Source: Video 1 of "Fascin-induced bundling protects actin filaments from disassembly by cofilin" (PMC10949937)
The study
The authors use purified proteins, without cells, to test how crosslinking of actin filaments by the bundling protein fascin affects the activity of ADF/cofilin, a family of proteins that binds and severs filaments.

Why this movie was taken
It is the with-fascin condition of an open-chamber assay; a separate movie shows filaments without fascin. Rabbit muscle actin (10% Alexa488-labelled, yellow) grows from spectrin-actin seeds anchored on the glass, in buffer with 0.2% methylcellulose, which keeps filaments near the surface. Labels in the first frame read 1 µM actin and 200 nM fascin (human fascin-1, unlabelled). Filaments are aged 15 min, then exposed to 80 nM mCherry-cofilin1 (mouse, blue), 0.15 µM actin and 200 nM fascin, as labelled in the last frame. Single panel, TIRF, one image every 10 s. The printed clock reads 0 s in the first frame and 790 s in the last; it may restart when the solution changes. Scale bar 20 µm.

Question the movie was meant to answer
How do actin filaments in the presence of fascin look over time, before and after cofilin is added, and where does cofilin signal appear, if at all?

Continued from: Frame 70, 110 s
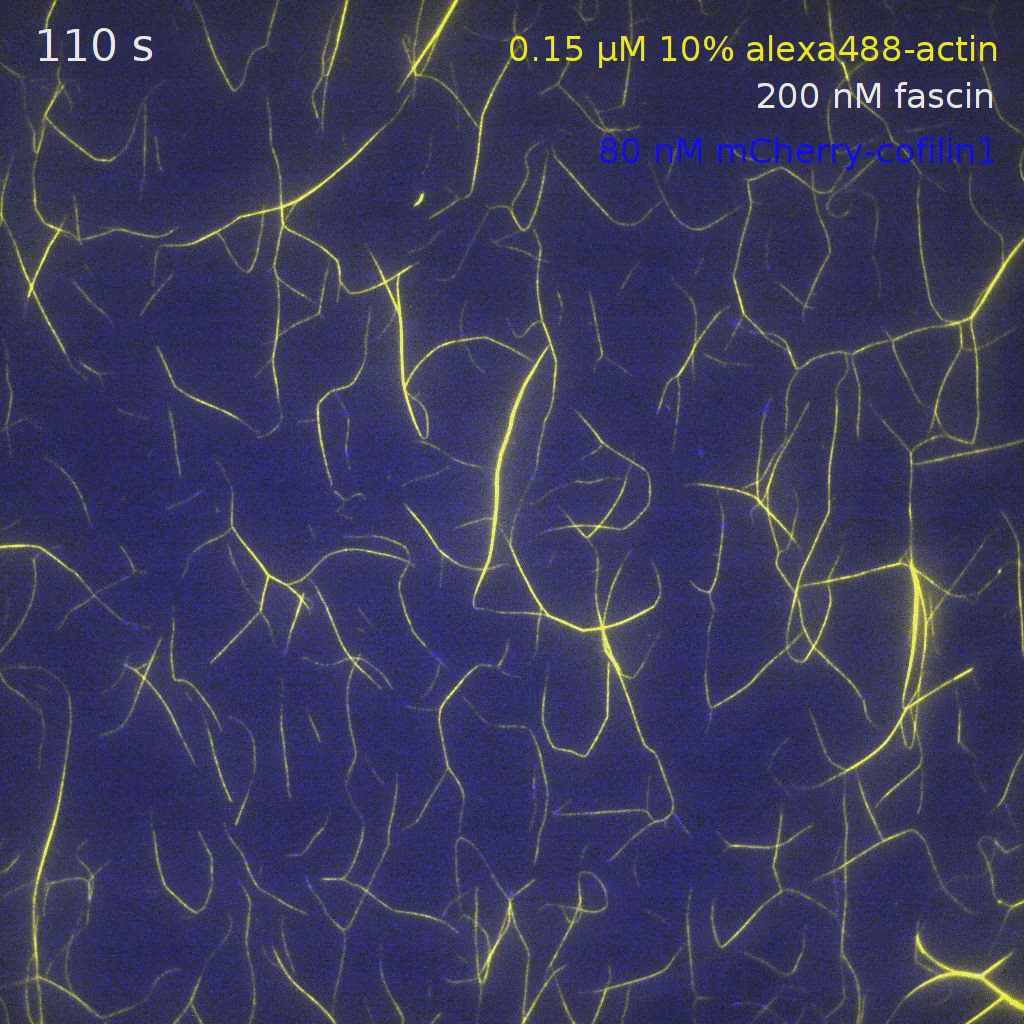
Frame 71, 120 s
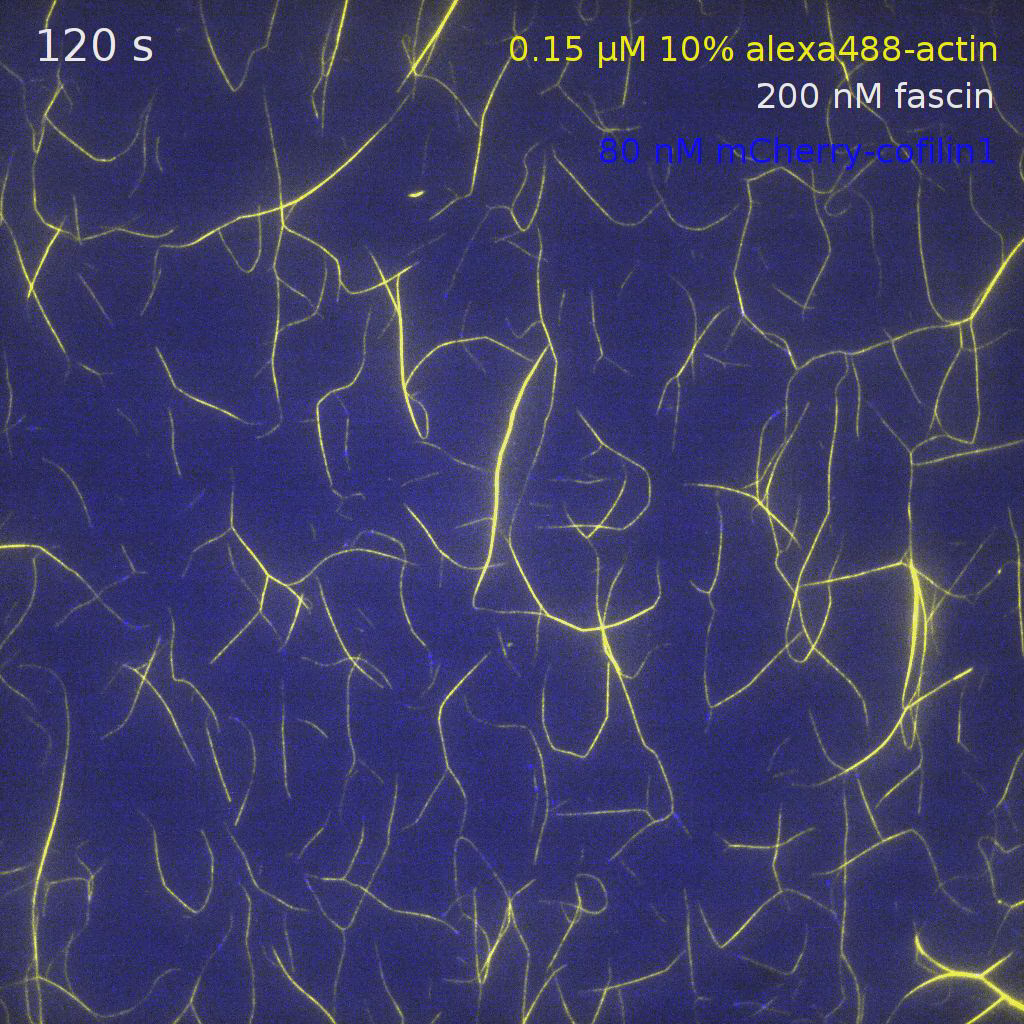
A thin strand loses its tip, which may be the first visible cut by cofilin, while the thick bundles still hold. The strand lies below the centre. For about a minute its outer part had been bent over into a Y where it met another thin filament. By 120 s the Y has gone: the strand ends abruptly at the former junction and lies straight, and a thin piece with a bright speck beside it lies just beyond the new end. Depolymerization could not remove several micrometres in 10 s. The recoil shows that the junction had been holding the strand bent. I see no cofilin domain at the break, so a domain too small to detect, or plain loss of the contact with the tail still on the other filament, remains possible; this event alone does not establish severing.

Bound mCherry-cofilin is still sparse. The patch at the tip of a thin strand in the branched knot right of centre persists as that tip bends over, so it moves with the actin. A new spot coincides with the kink of a brighter strand above it, possibly carried there by a nearby filament rather than freshly nucleated.

The thick bundles show neither breaks nor clear domains, though ten seconds is too short to establish protection.

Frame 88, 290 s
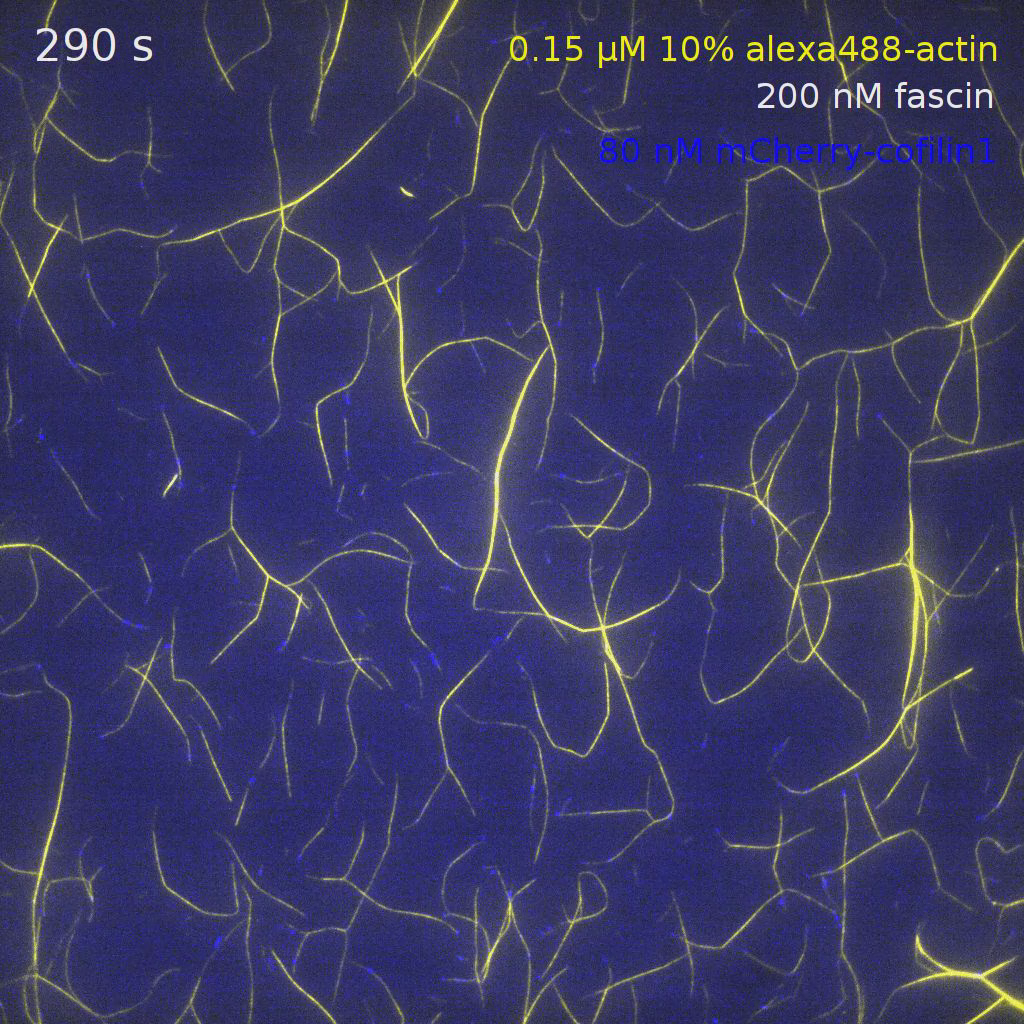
Cofilin's action is spreading through the thin actin, and the first cofilin domain has appeared on a thick bundle. mCherry-cofilin patches become more numerous by 290 s but stay short, mostly 1–3 µm, suggesting that new nucleation, not extensive domain growth, accounts for much of the gain. Left of centre, a thin filament has lost its foot, and short cofilin-bearing pieces lie beside its new end. Severing is the likely cause, though pieces drifting in from solution could add to the debris.

At about 270–280 s a patch about 2 µm long appears on the shaft of the central bundle and holds its place; a fainter one follows lower on the shaft, and a spot marks the branch point of the lower-right bundle. So fascin-rich bundles are not closed to cofilin. Yet the first domain comes over 200 s later than on thin filaments, although the bundle packs many filaments into its length, which suggests slower binding there. The sudden onset could also mean that a cofilin-bearing fragment was captured. The shafts remain unbroken.

Bundling also continues. Between 200 and 230 s, loose thin strands at the lower end of the right-hand bundle become a smooth, curved extension of it, probably because fascin zippers them in; growth near the critical concentration would be far too slow.

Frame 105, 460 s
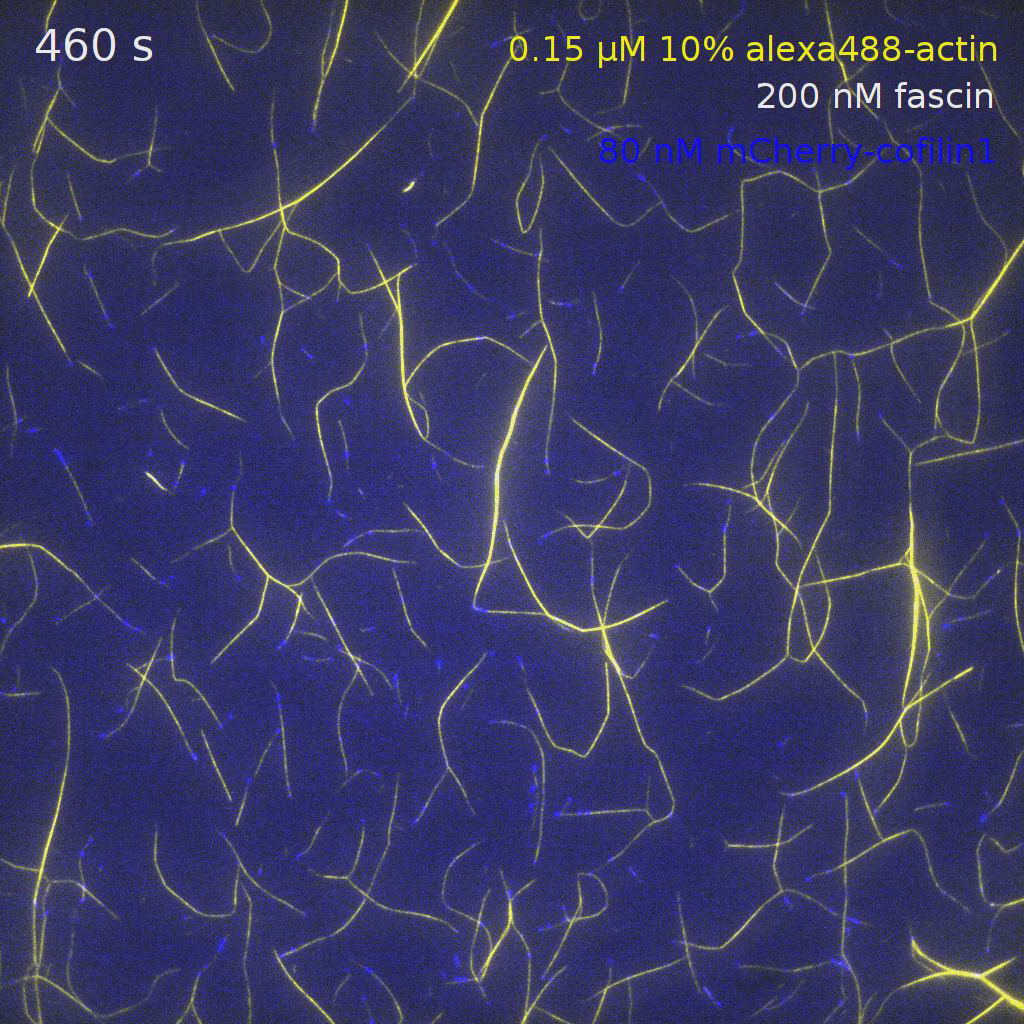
Cofilin is now fragmenting the thin actin at many sites, and it is gaining ground on the thick bundles without breaking them. Bound mCherry-cofilin becomes brighter and more widespread, mostly as short patches on thin filaments and small fragments. Below and right of the central bundle, a curved filament loses most of its left arm by about 420 s, and cofilin-bearing pieces lie near the lost stretch, which strengthens the case for severing. Left of the central bundle, a thin descending strand separates from its arched partner between about 320 and 380 s. Severing could do this, but so could loss of fascin links, which individually last only seconds in other assays.

One decorated filament is captured whole. From 290 to 370 s a short filament with cofilin on one end pivots below the thin horizontal strand at the foot of the central bundle. At 380 s it lies along that strand, which brightens, and its cofilin patch now sits at the sharp corner where the strand meets the bundle's tapered tail. This is probably fascin zippering, and it shows that a filament partly covered by cofilin can still join others through its bare part.

On the central bundle, the patch seen since about 280 s persists in place and others appear, but most of the shaft is still unmarked and its actin unbroken. Cofilin binding there is slower than on thin filaments, not absent.

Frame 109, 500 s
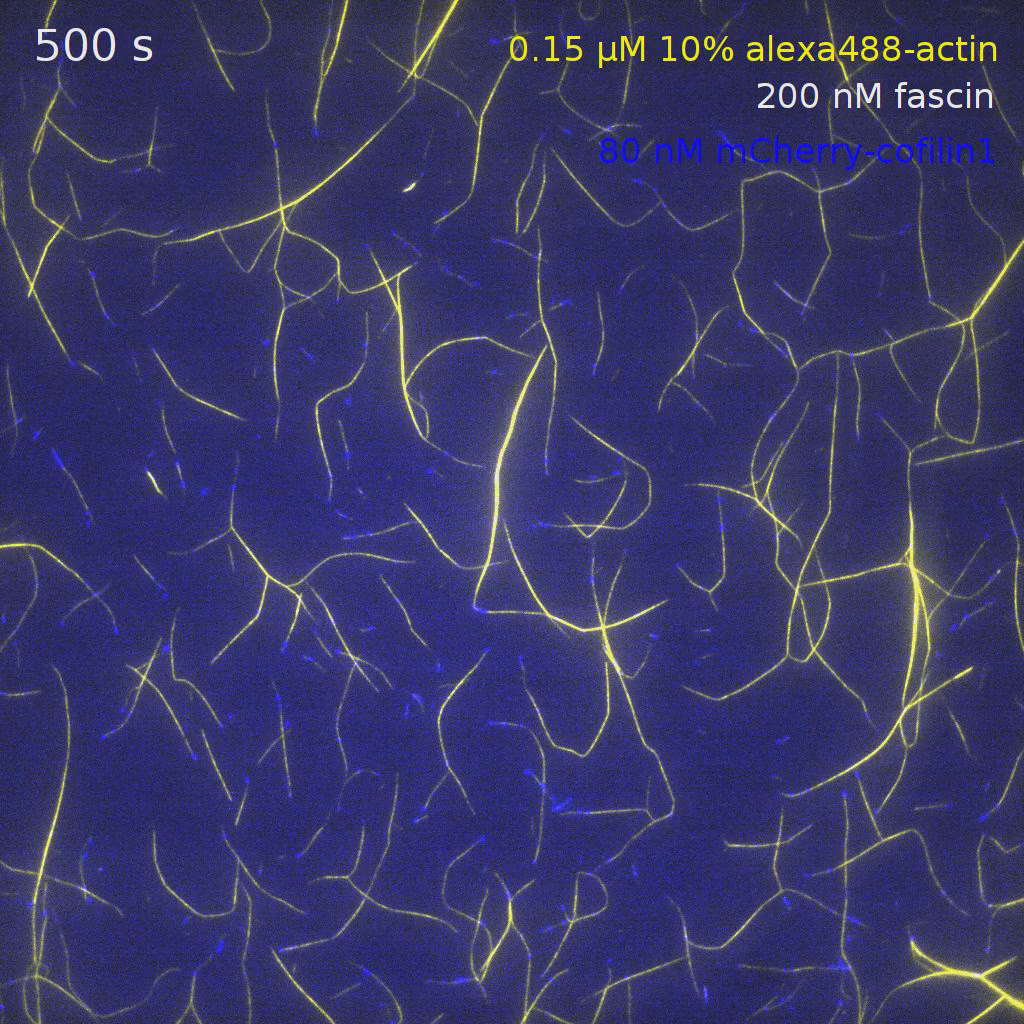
Cofilin keeps converting thin actin into short, mobile pieces, while the fascin-rich bundles stay whole even as they take up a little more cofilin. The clearest rearrangement is left of the central bundle: a thin filament beside the arched strand swings its cofilin-bearing end upward in steps and straightens by 500 s. That end was probably freed earlier and now pivots about its other, held end, so I would not count this as a new cut. Above the central bundle, a narrow loop opens at its tight bend into two strands by 480 s, possibly by severing there or simply by lost contact; no bound cofilin is visible at the bend beforehand.

Bound mCherry-cofilin gains a little, notably at the free left end of a horizontal thin strand below the centre. The decorated filament captured at the foot of the central bundle keeps its patch at the corner without a break, so its crosslinks, or their replacements, have held for two minutes beside bound cofilin. On the central bundle the established patch stays fixed and the signal around it strengthens slightly. The shaft does not break there, as expected if intact neighbours keep bridging any filament that is cut.

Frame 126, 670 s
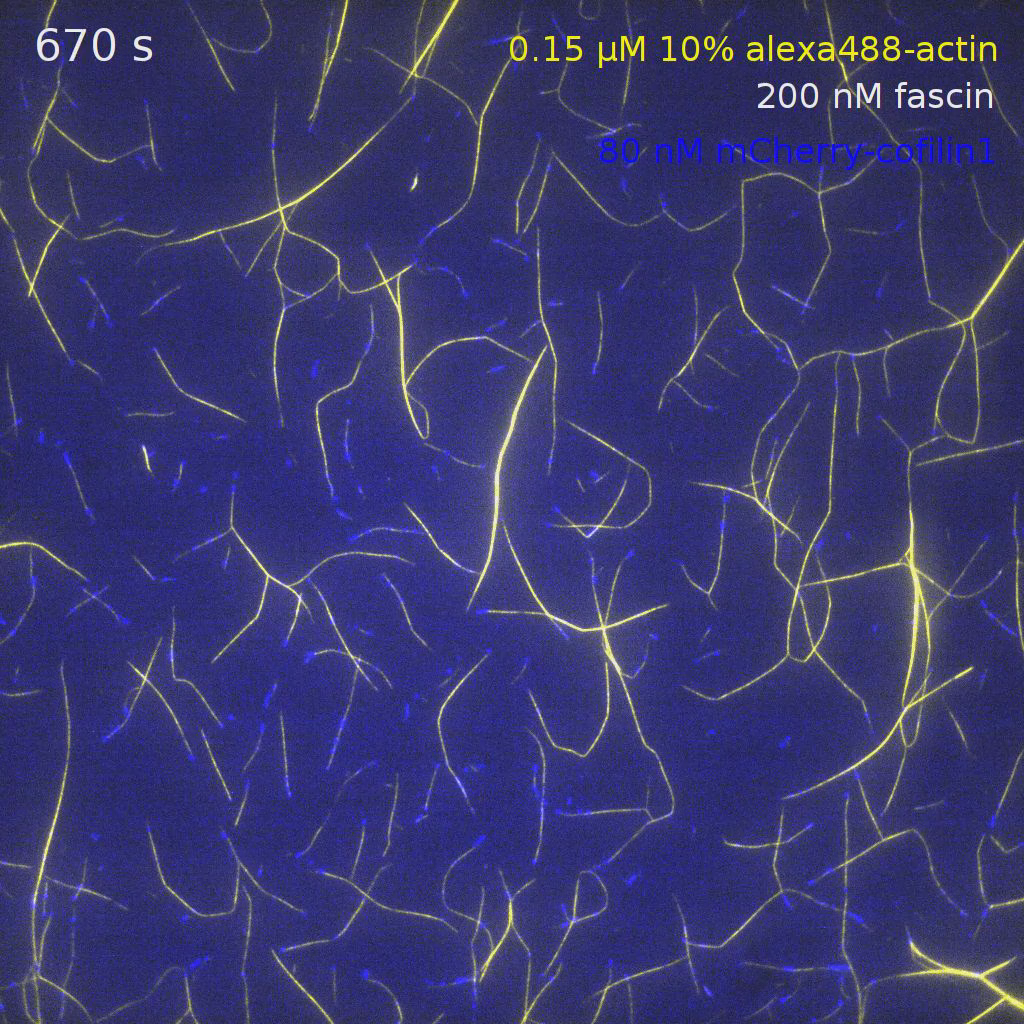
A link at the edge of the crosslinked network has now failed, probably with cofilin's help. The sharp corner at the foot of the central bundle, covered since 380 s by the cofilin-bearing end of a captured filament, still holds at 580 s. At about 590–600 s the bundle's tapered tail starts to swing free, by 610 s it has straightened, and by 670 s a clear gap separates it from the horizontal strand, whose end keeps the cofilin patch. The recoil shows the joint carried bending tension. The bridge at the corner had been only a dim, thin strand, so cutting one or a few filaments could release it; loss of fascin links alone remains possible.

As the tail swings, a thin, partly cofilin-bearing filament that crossed it becomes aligned against it, probably by fascin zippering. Elsewhere, bound cofilin spreads on thin actin. Left of the central bundle, a long curved filament straightens by 640 s, presumably after its lower end was severed or released, and its free end carries cofilin.

The thick bundles are also being decorated: patches on the central shaft multiply and begin to merge, and weaker signal runs along the right-hand bundle. Their actin shows no gap, so visible disassembly remains concentrated on thin strands and weak joints even though cofilin binding does not.

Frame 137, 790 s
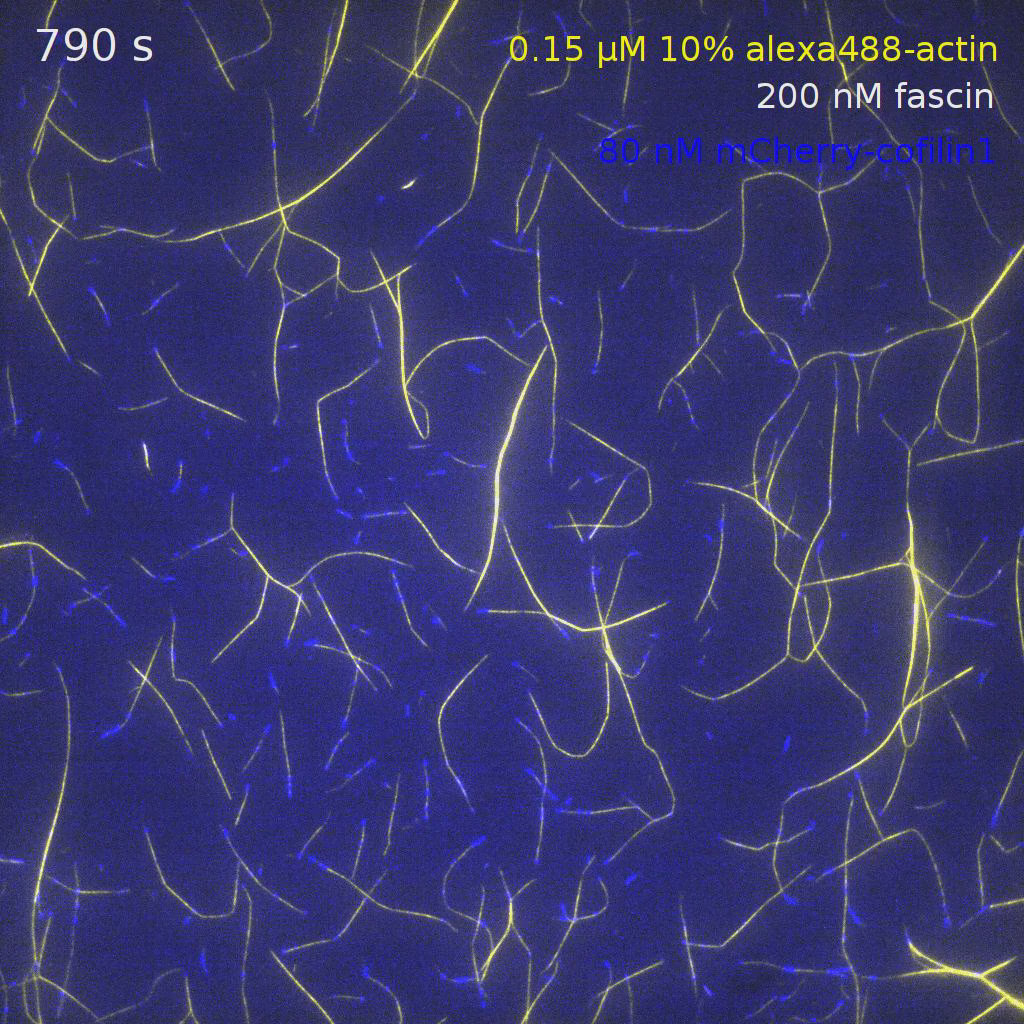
Cofilin keeps cutting thin actin to the end of the record, and it now marks the fascin-rich bundles too, yet their main shafts remain continuous. Several cuts coincide with bound cofilin. Right of the central bundle, mCherry-cofilin covers the tip of a tight V that is closed at 690 s; the tip parts over 700–710 s and both new ends keep cofilin. At lower right, a thin strand breaks at a cofilin patch on its right arm by 730 s, and what remains then straightens. Left of the upper-central bundle, another strand parts beside the cofilin at its kink by 730 s. Severing is the likely cause in all three, perhaps helped by bending stress.

The central bundle now carries cofilin along much of its shaft, as patches that stayed in place, widened and partly merged; the right-hand bundle shows weaker signal near its top, and the lower-right one a persistent spot at its branch point. Their actin does not visibly dim or break, although it is displayed near its ceiling, so cuts to some of their filaments could go unseen. Fascin crosslinking therefore seems to delay cofilin binding and, more clearly, to keep cut or decorated filaments held together, rather than to exclude cofilin. How much is due to fascin itself needs the movie without it.

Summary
Fascin and cofilin act in opposition on the same actin: fascin gathers neighbouring filaments into bundles, and cofilin breaks up actin that remains thin. At 0 s the filaments are few, short and apart. By 60 s there are more than a hundred, beyond what elongation can supply, so methylcellulose probably pressed existing polymer onto the surface. At 220–230 s two strands at the centre zip into one, by 240 s neighbours share stems in three-way junctions, and by 370 s separate strands have joined into a network.

After 15 unimaged minutes the clock restarts with aged actin, including a few thick bundles, and cofilin. Bound mCherry-cofilin appears at about 50–60 s and dots thin filaments by 110 s. Probable severing becomes common between 290 and 460 s and continues to the end. On the thick central bundle a first cofilin patch appears at about 270–280 s; by 790 s much of its shaft is marked. A thin joint at its foot gives way at about 600 s. Short, cofilin-bearing pieces are common by 790 s, yet the main bundle shafts remain continuous, overall actin signal falls only about 5%, and some bundling has continued.

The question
With fascin, actin goes from sparse single filaments (0 s) to a branching, partly bundled network (240–370 s). After cofilin is added, its signal appears first as short patches on thin filaments, kinks, free ends and fragments, and later, more than 200 s behind, as patches on thick bundles: clearest on the central one, weaker on the right-hand and lower-right ones.

So bundles are not free of cofilin, but they are bound later and are not visibly broken. The companion movie of filaments grown without fascin, at the same cofilin concentration, differs sharply: filaments already break into short pieces within a few minutes, and by 570 s most remaining actin is covered by cofilin and total actin signal has fallen to roughly a third. Its label lists fascin in the cofilin solution, so the difference points to prior bundling rather than to free fascin. In the flow-chamber movie with fascin and more cofilin, brighter strands also outlast dim ones. Limits remain: the movies are displayed differently, bundle actin is near its display ceiling, bundle size is unknown, and a thick bundle could survive cuts to some of its filaments.

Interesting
1. A filament with cofilin on one end swings below a thin strand at the foot of the central bundle, then lies along it at 380 s, bringing its patch to the corner that opens at about 600 s. The capture is clear; whether this cofilin helped break the joint is a guess. Bending bundles of known filament number, with cofilin added before or after assembly, would test it.

2. Cofilin patches on the central bundle stay in place, widen and partly merge without a break. Either fascin slows nucleation and neighbours hold any cut filament, or fragments carrying cofilin are captured from solution; the abrupt start of the first patch fits both. My confidence that the patches are real is high, in the mechanism low. Separate-channel imaging of bundles of known size, with labelled fascin, would show whether fascin leaves as cofilin arrives.

3. Loose strands still zipper into bundles during cofilin exposure (200–230 s, 380 s and around 600–610 s). Severing may release filaments that fascin then captures, moving actin into a longer-lived pool. The joining is fairly clear, the link to severing a guess. Tracking labelled fascin and freed filaments, with and without cofilin, would test it.

